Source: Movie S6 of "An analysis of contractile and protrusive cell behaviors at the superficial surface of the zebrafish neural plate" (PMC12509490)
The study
The authors use fast, high-resolution confocal imaging of living zebrafish embryos, in the prospective hindbrain at about 10 to 12 hours post-fertilization, to study how neural plate cells behave while the plate narrows toward the midline and internalizes to form the neural keel. At these stages the plate is covered by a thin non-neural epithelium, the enveloping layer.

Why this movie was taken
It is part of the basic description of actin in neural plate cells. The embryo carries the transgene Tg(actb1:GFP-utrCH), a GFP-tagged actin-binding utrophin reporter, shown in greyscale (brighter means more reporter signal); no mutation or treatment is stated. Four panels show the same field simultaneously at four depths, left to right: the neural plate surface (0 µm), then 1.2, 2.4 and 3.6 µm deeper. The study images embryos from the dorsal side; orientation and exact stage are not stated for this movie. One frame every 15 s, 60 frames (about 15 min); no clock is printed. Scale bar 10 µm (left panel).

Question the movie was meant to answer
How do the distribution and dynamics of the actin signal compare between these depths?

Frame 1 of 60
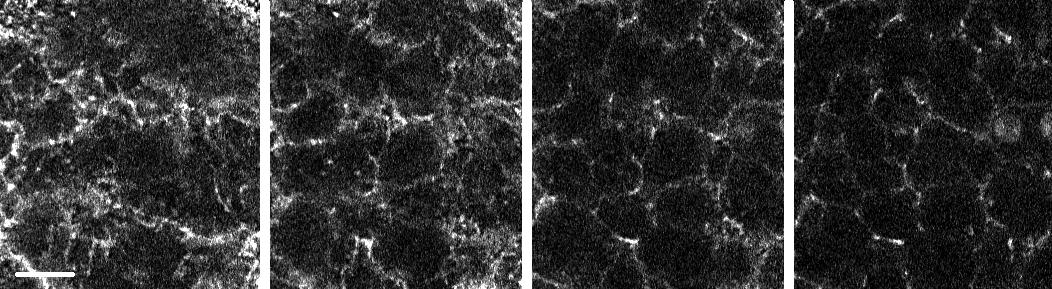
The neural plate cells here belong to a tissue that is narrowing toward the midline and sinking inward to form the neural keel, beneath the thin enveloping layer. Actin filaments under each membrane, pulled by myosin, set cortical tension, while branched actin drives protrusions; in other work, both help cells shrink contacts, exchange neighbours and internalize. The utrophin reporter binds filamentous actin, so its brightness tracks filament density but cannot by itself show contraction. Zebrafish plate cells are also known to begin neurulation without a conventional epithelial organization [PMC6372647]. The movie asks whether the cell surface and the contacts just below it organize and remodel actin differently.

At the start, the surface carries the densest and least orderly actin: ragged, beaded borders, bright puncta and diffuse mesh-like patches beside dark, actin-poor areas. Some is probably plate-cell cortex or small protrusions. The very bright, beaded patches at the edges of the field are more likely enveloping-layer cells, brought into this plane by the embryo's curvature; that layer also makes actin-rich basal ruffles at other stages [PMC2700972], so it could add to the mesh. By 2.4 to 3.6 µm down, cells roughly 10 µm across have dark interiors and thin cortical outlines, with actin concentrated in short contact segments and some cell corners. Some of the dimming with depth may be optical. One frame cannot yet show which structures are pulsing or stable.

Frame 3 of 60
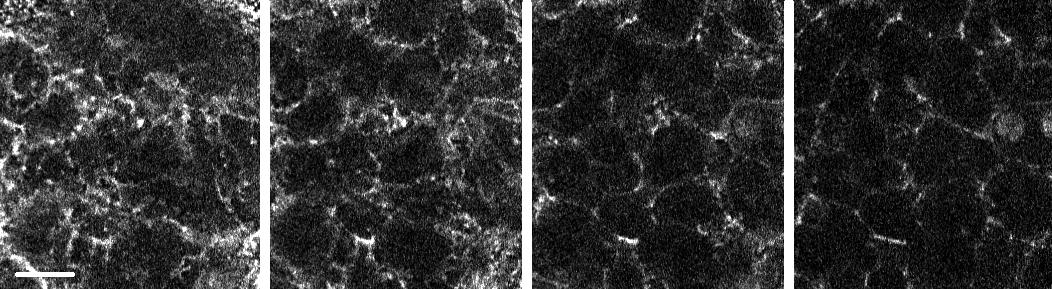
Over these 30 seconds the superficial actin is already being rearranged, while the cells beneath it keep their outlines and neighbours. At the surface, a long border between the lower cells loses its continuous beaded line on one side and breaks into faint patches, while its other half persists as a fuzzy band. Small puncta and mesh nearby change shape from frame to frame. Filament turnover within tens of seconds is plausible for cortex or small protrusions, but slight movement of an uneven surface through this thin plane could look similar.

Deeper contacts also vary. At 1.2 µm, one bright contact near the centre dims while the puncta at its end remain, and at 3.6 µm a curved segment shrinks to a spot. In contrast, one short contact stays strongly actin-rich from 1.2 to 3.6 µm, showing that actin enrichment differs between individual contacts, not just with depth. That contact does not clearly shorten, so its actin cannot yet be tied to contraction.

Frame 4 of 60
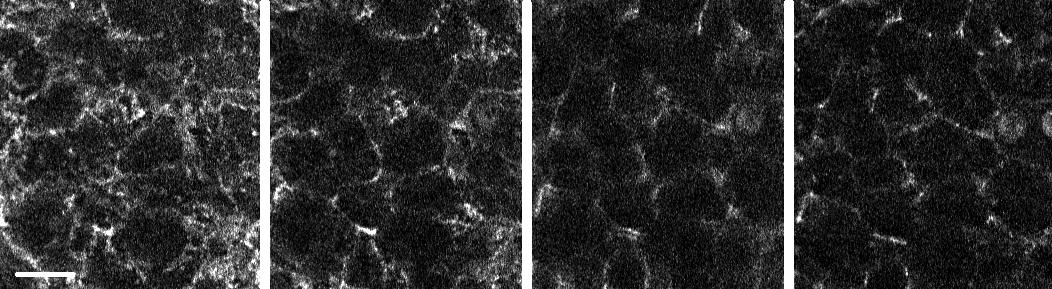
Most of the apparent actin change in these 15 seconds probably reflects the plate shifting relative to the imaging planes, not cells rebuilding their cortex. At the nominal surface, the mesh gives way to darker, rounded cell bodies and an arched border near the top that was in the 1.2 µm plane one frame earlier. A curved central contact has likewise passed from the 2.4 µm plane to the 1.2 µm plane. The upper three planes also shift sideways together by one to two micrometres, while the deepest hardly changes, so embryo or stage movement during the stack is more likely than many cells remodelling in step.

This weakens my earlier reading of rapid superficial turnover, since a small depth shift can swap mesh for outlines. It also shows how shallow that mesh is: about a micrometre down, the cells mostly have thin cortical borders. The actin-rich short contact survives the shift, supporting a real difference between contacts.

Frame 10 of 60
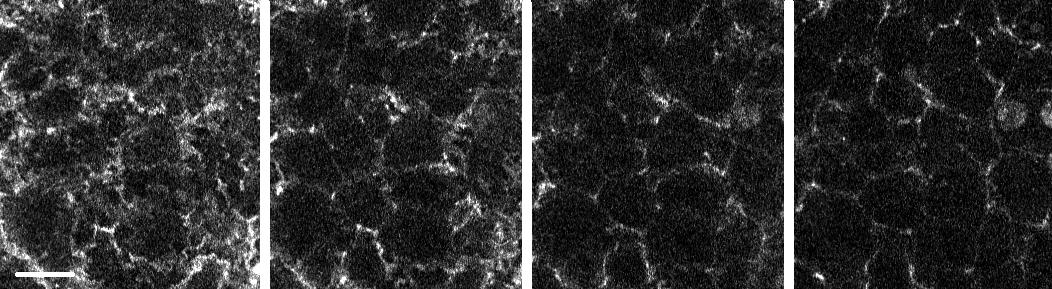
The embryo's jolt has finished, so most changes after frame 5 can be read more fairly as actin dynamics, though slow depth drift remains possible. The deepest cells made the same sideways jump one frame after the others, which supports movement during the frame 4 stack.

Actin enrichment now shifts between contacts while the cells keep their recognizable arrangement. The short actin-rich contact fades gradually at 1.2 µm while staying fairly bright at the surface. So its enrichment through depth, which I treated as a lasting difference, looks at least partly transient. Nearby, a central contact weakens as the one beside it brightens. Probably local cortical filaments assemble and disassemble over about a minute, but contraction is not shown.

At the surface, one cell's dark face gains faint mesh while a neighbouring mesh patch gives way to sharper borders. These opposite changes suggest local remodelling, although tilting of the plate could contribute. At 3.6 µm the cells keep a simpler network of thin outlines with bright corners.

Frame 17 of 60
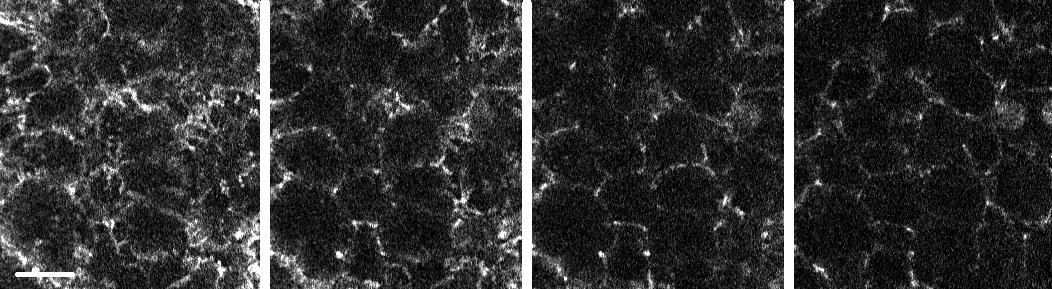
The superficial actin becomes more border-like: over about 105 seconds, mesh between the central cells gives way to thin arched borders, and a small actin-poor cell profile gains a clear outline. Similar outlines already lay 1.2 µm deeper, but the deeper planes show no matching upward shift of the whole tissue, so thinning of the mesh or a local change in the height of these cell tops fits better than drift. Beside these cells, short finger-like bars persist for several frames and shift shape, suggesting small actin protrusions or ruffled membrane.

The short contact I described as fading keeps losing actin at 1.2 µm until about frame 15, with only a slight upturn after, while at 2.4 µm it recovers a little, mostly at its ends. Its actin can therefore run on different courses at neighbouring depths. At the surface its bar, about 3 µm long, bends from about frame 12 into a hook with a thin limb and by frame 17 is a compact spot with a faint fork, while deeper it still spans its full length. That could be superficial redistribution or a tilted contact leaving the plane; no neighbour exchange is visible.

Meanwhile the central contact dims at 2.4 and 3.6 µm yet stays actin-rich nearer the surface, so actin levels at one contact can change differently with depth.

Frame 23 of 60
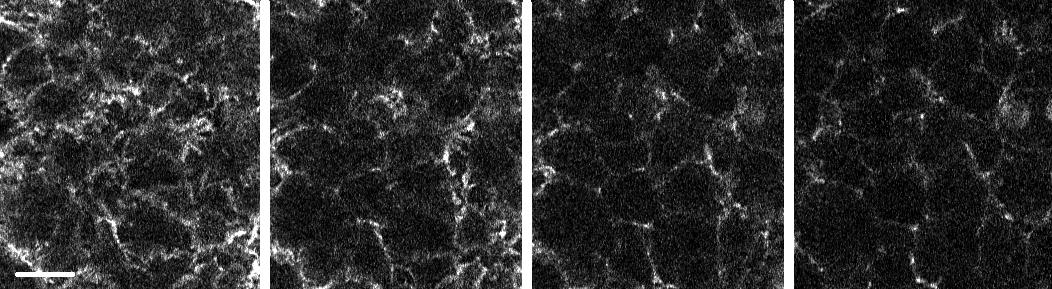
Actin builds up along a contact adjoining the short contact I have been following, instead of the short contact disappearing. At the surface, the compact spot and faint fork below it become a continuous line about 5 µm long, mostly within the first 45 seconds, and the line persists. The same limb brightens at 1.2 and 2.4 µm. A small bar still branches from its upper end, so the earlier condensation was not progressive contact loss. Local cortical assembly is plausible; without a clear length change or neighbour exchange, contraction remains unproven.

Deeper, a slanting contact also gains actin at 3.6 µm. Its 2.4 µm counterpart brightens, then partly fades, so enrichment again varies along depth.

The superficial trend toward sharp borders does not last: the small cell's arch is crisp early, then becomes broad and hazy. Renewed mesh or slight depth drift could explain this. Nearby finger-like bars repeatedly branch and reshape, strengthening the case for dynamic protrusions or ruffles at the surface, while deeper cells retain thin outlines.

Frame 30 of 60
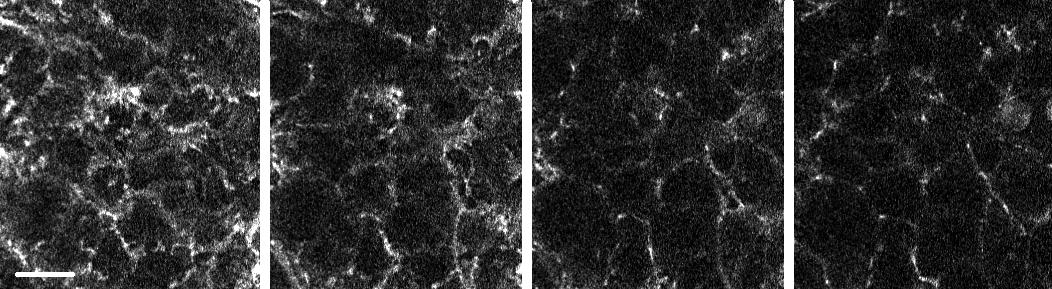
Surface actin becomes concentrated in one patch instead of rising everywhere. Between the central cells, loose mesh and a compact bright spot grow into a dense patch several micrometres wide, mostly by frame 27, and it persists. The patch strengthens at 1.2 µm too, but its 2.4 µm counterpart gains little and 3.6 µm shows no matching rise, so local assembly of superficial cortex or ruffles fits better than whole-plate drift, though local bulging could contribute. A tiny punctum on a nearby actin-poor cell face lasts about a minute, then vanishes.

At 1.2 µm, the ragged, finger-bearing border becomes a thinner line enclosing a small dark profile, with a similar loop at 2.4 µm; this could be a protrusion, a gap or a small cell end.

The contact that gained actin last time thins at the surface while its 3.6 µm continuation strengthens from spots into a line. The slanting contact stays actin-rich at 3.6 µm. Actin at a contact therefore changes independently with depth, or the contact tilts; shortening is still not evident.

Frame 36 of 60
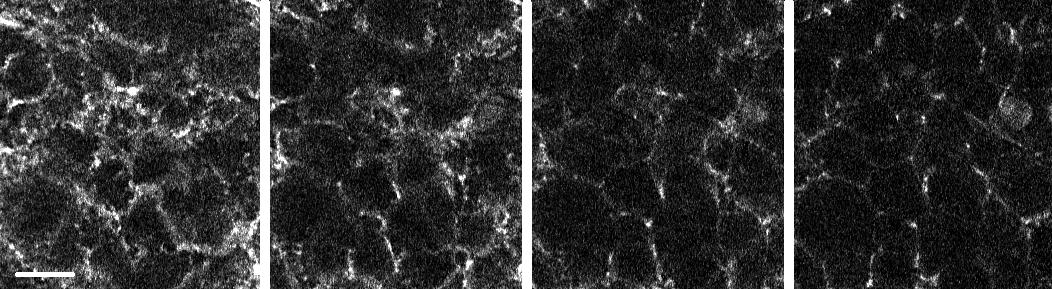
Surface actin is being condensed as well as assembled: over about 90 seconds, the dense patch between the central cells resolves into a bright bar roughly 4 µm long, with looser mesh around it. The bar forms by frame 33 or 34 and persists. A bright spot at 1.2 µm and a short line at 2.4 µm lie close beneath its compact end, so it probably caps a cell contact or corner instead of being only a superficial ruffle. Nearby, a surface cell trades mesh for a rounder, actin-poor face with a thin border.

Upward displacement of the whole plate does not explain this sharpening: a rounded profile with diffuse reporter signal, strongest at 3.6 µm and faint at 1.2 µm, keeps about the same signal at each depth, and the deeper outlines do not move up through the planes.

A contact between central cells strengthens from faint spots into a short line at 1.2 µm and brightens at 2.4 µm, mostly by frame 34, with a bright counterpart at 3.6 µm. Here enrichment spans several depths, unlike the layer-specific changes before. The small looped profile at the ragged border loses its clear outline, favouring a transient protrusion or gap, although a local height change remains possible. No neighbour exchange is evident.

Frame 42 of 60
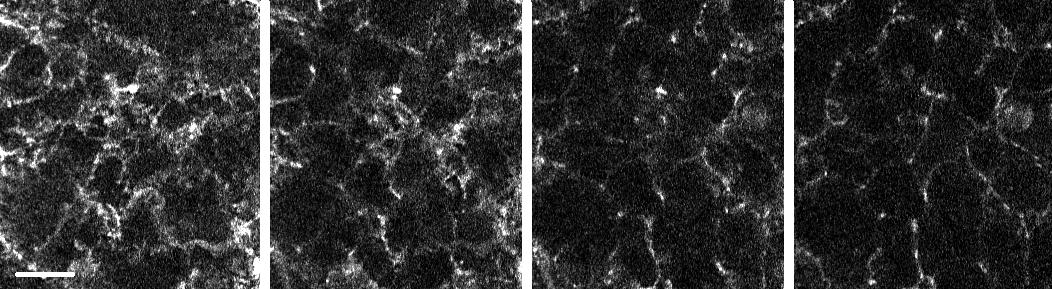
Cortical outlines emerge from the superficial mesh in several cells while the bright actin bar holds its place and length. Over these 90 seconds a small rounded profile appears beside an already outlined cell, mostly from frame 40, and their shared border brightens into a short segment. The small central cell also regains its arched border by frame 41, so its outline has now come and gone more than once. Cortical actin may be reorganizing, or these cell tops may be shifting locally relative to the thin plane.

The rounded profile with diffuse reporter remains visible at 2.4 and 3.6 µm with little change, so the tissue beneath is not rising or sinking abruptly while the surface reorganizes.

The bar's persistence suggests a more stable actin assembly than the mesh around it. The actin beneath it also strengthens: the short line at 2.4 µm condenses into a spot that is brightest in frame 42, and a short line close by at 3.6 µm brightens from about frame 39. Enrichment here now spans the surface to 3.6 µm, which favours a contact or corner between cells over an isolated ruffle. The central contact that had gained actin weakens at all three deeper levels by about frames 38 to 40 and partly recovers at 1.2 µm by frame 42, so its enrichment rises and falls within a few minutes. No neighbour exchange is evident.

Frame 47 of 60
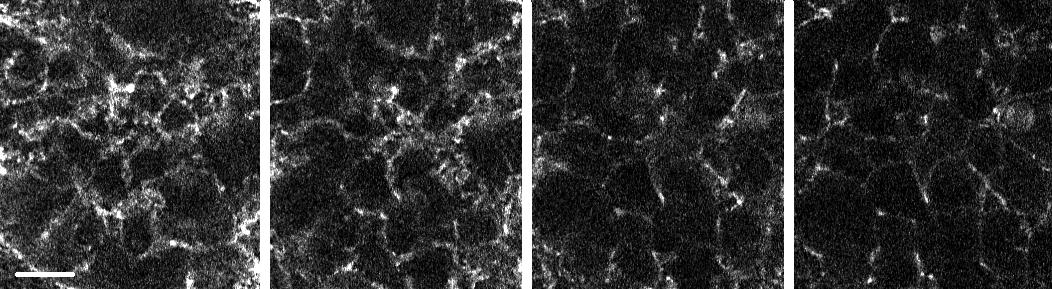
Actin extends from the persistent surface bar as cell outlines beside it sharpen. Its compact end holds, while from about frame 45 the other end continues into a line between neighbouring cells, giving a branched shape. Cortical actin probably lines up along adjoining contacts here, which again favours a contact junction over an isolated ruffle. The spot beneath it at 1.2 µm stays bright, the one at 2.4 µm dims only partly, and the 3.6 µm line peaks near frame 44 before weakening, so the deeper part of this assembly varies while its superficial end is stable.

The adjacent small rounded profile gains a clear arched border by frame 44 and keeps it, whereas the central cell's arch breaks up by frame 46, its left side becoming hazy. Opposite changes in neighbouring cells point to local cortical remodelling or uneven shifts in cell height, not movement of the whole plate.

Below that arch, the central contact regains actin: its short segment at 1.2 µm becomes a longer curved line, with matching lines at 2.4 and 3.6 µm. This is renewed enrichment or a contact tilting into plane; no shortening or neighbour exchange is evident.

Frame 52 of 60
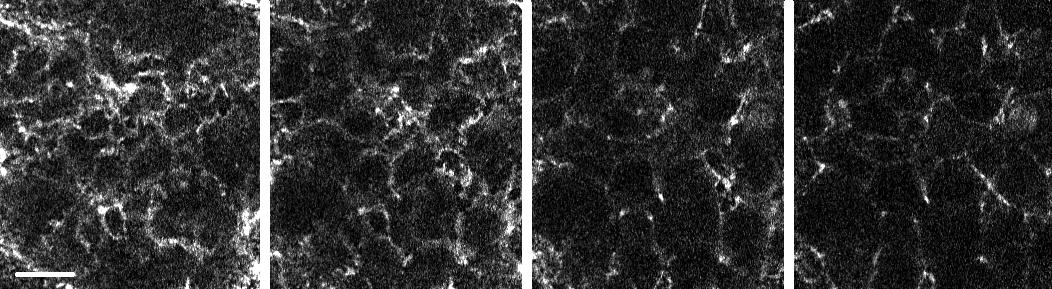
Small actin-rimmed loops, roughly 3 to 5 µm across, form or sharpen at several contacts. At 1.2 µm, the ragged mesh of the finger-bearing border opens by frame 51 into a beaded ring around a dark centre. At 2.4 µm the contact below first thickens and serrates, then opens into a similar loop, so one structure probably spans both levels. Protrusions or blebs enclosed by cortex, or a brief gap between membranes, would fit; actin alone cannot distinguish them. The looped profile I called transient may be a recurring feature of this border. At 3.6 µm the slanting contact keeps a side branch through frame 51, where it meets an adjoining contact, and the branch fades by frame 52; this is more likely a cell corner than another loop.

A second kind of loop is longer-lived: at another 3.6 µm cell corner, an incomplete actin loop already present at the start of this interval closes into a full ring by frame 51. Loops are therefore not confined to the surface.

At the short contact, two finger-like bars reach inward from the surface line and join by about frames 51 to 52 into a bright rim around a dark profile about 3.5 by 5 µm. The rim closes 1.2 µm down as well but not at 2.4 µm, so it encloses a shallow structure, perhaps a cell top or a protrusion; no shrinkage is seen. The bar's compact end persists, but its downward extension breaks into puncta.

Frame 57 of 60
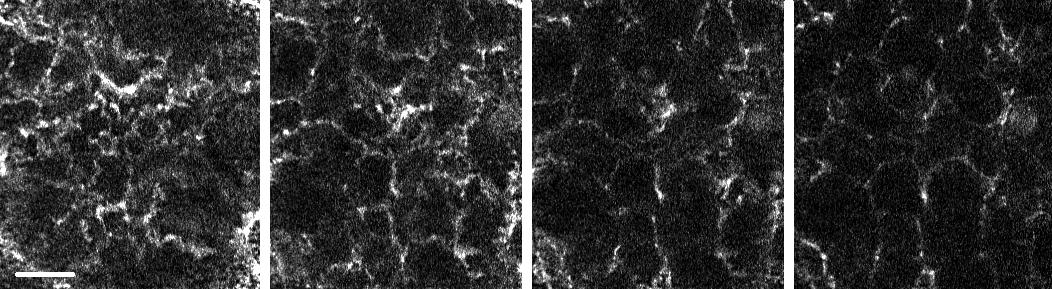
Actin at the surface consolidates along a cell border. The persistent bar's compact end and the oblique patch beside it join within about 15 to 30 seconds, then sharpen into a curved line roughly 10 µm long, edging the darker cell above. This strengthens the case that the bar belongs to a cell contact. Below it, mesh separates into short finger-like bars, probably ruffles or small protrusions. A patch beneath this region also brightens at 2.4 µm, mostly from frame 54, so actin enrichment reaches deeper here, although a local height change could contribute.

The loops differ in lifetime. The 2.4 µm loop at the finger-bearing border opens by about frame 53, leaving an irregular cluster around smaller dark holes. The rimmed profile at the short contact stays closed until about frame 56 at the surface and a frame longer at 1.2 µm, without clear shrinkage, so a narrowing cell top gains no support. The 3.6 µm corner ring instead persists: it is a clear ring through frame 55 and still faintly there at frame 57, dimmer rather than lost.

Also at 3.6 µm, one end of the slanting contact breaks up from frame 53 while a new short arm and an arched outline appear at the same corner, and a central contact becomes a longer, more continuous line. Redistribution, tilting or a small rearrangement at that corner would fit; a neighbour exchange cannot be established.

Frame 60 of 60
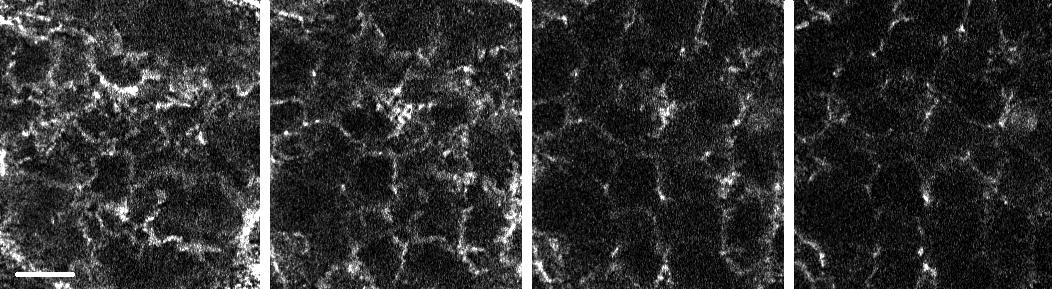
In these last 45 seconds, actin-poor cell faces open within the superficial mesh while the curved actin-rich border above them keeps its place. A small central cell darkens and gains a clearer rim by frame 59, and a larger neighbour acquires a broad, hazy arch, clearest in frame 60. The small cell's outline already lay 1.2 µm below, so either the mesh over it thins or its top rises locally; the deeper outlines show no upward shift of the tissue as a whole. The arched outline at 3.6 µm partly dims too, which could be actin loss or tilting.

The short contact's surface line breaks down to an irregular spot by frame 59, so its enrichment again proves temporary, and the rimmed profile below it is no longer recognizable.

Overall, surface actin alternates between mesh, finger-like bars and border lines, while deeper cells keep thin outlines whose contact enrichment waxes and wanes. The surface pattern is also lost faster than the deeper one: local correlation after two minutes is about 0.5 at the surface against about 0.6 at 3.6 µm. No neighbour exchange is evident in these 15 minutes, and contraction remains untested.

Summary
Neural plate cells carry a thin actin cortex beneath their membranes. Together with myosin, which is not imaged here, it is known to set tension while the plate narrows and internalizes. At the start, the surface holds ragged mesh, puncta and beaded borders, partly perhaps from the overlying enveloping layer, while cells 2.4 to 3.6 µm down show thin outlines with bright segments and corners. A jolt at about 0:45 to 1:00 shifts the tissue 1 to 2 µm sideways and mixes depths, so changes there say little about actin.

From about 2 min, the surface alternates between mesh, finger-like bars and borders. A dense patch grows between central cells (5:30 to 7:15), condenses into a bar about 4 µm long by 8:00, and joins a curved border about 10 µm long by 14:00. Actin lies under the bar at 1.2 and 2.4 µm too, so it probably caps a cell contact. Actin at deeper contacts repeatedly brightens and fades over roughly one to several minutes. Local height changes may explain some surface outlines, but no further upward shift of the whole tissue follows the jolt. No neighbour exchange is evident, and contraction and internalization were not measured.

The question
The movie answers largely. The difference in distribution is clear: throughout, surface actin is densest and least orderly, 1.2 µm is intermediate, and 2.4 to 3.6 µm shows mainly thin cortical outlines with local enrichment (frames 1, 10, 30, 47 and 60). Optical dimming may exaggerate the brightness difference, but hardly explains the change in pattern.

Dynamics differ too, by a moderate amount. Allowing for local sideways movement, the pattern's correlation with itself two minutes later is about 0.49 at the surface, 0.57 at 1.2 µm, 0.60 at 2.4 µm and 0.62 at 3.6 µm. So the surface reorganizes fastest, although small height changes would disturb its thin mesh more than upright contacts. Deeper contacts also change, sometimes independently of the surface (frames 10 to 30) and sometimes across several depths (frames 30 to 44). Without a membrane marker, the share due to filament turnover is unknown.

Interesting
Actin-rimmed loops 3 to 5 µm across appear at contacts and corners, with different lifetimes. Those at the finger-bearing border and the short contact last about one to two minutes (frames 50 to 57), while one at a 3.6 µm corner persists for more than four (about frames 40 to 58). They could be blebs, interlocking protrusions, small cell tops or gaps. The lifetimes are fairly certain, the identity is not. Mosaic membrane labelling plus an extracellular dye would separate these.

Actin at one contact can rise at one depth while falling at another (frames 17 and 30), perhaps because filament assembly is regulated locally along its height. Confidence is moderate, since a tilted contact could look similar. Finer, faster stacks with membrane and myosin reporters would test this and whether enrichment precedes shortening.

A rounded profile about 5 µm wide with diffuse reporter persists at 2.4 and 3.6 µm, and a second lies nearby at 3.6 µm early on (frames 1 and 10). It could be a small rounded cell, a bleb or a cell fragment; a nucleus holding unbound reporter is less likely, since neighbouring cells show nothing as bright at these depths. Its persistence is clear, its identity a guess. A nuclear marker, a cell-death marker and deeper stacks would decide.

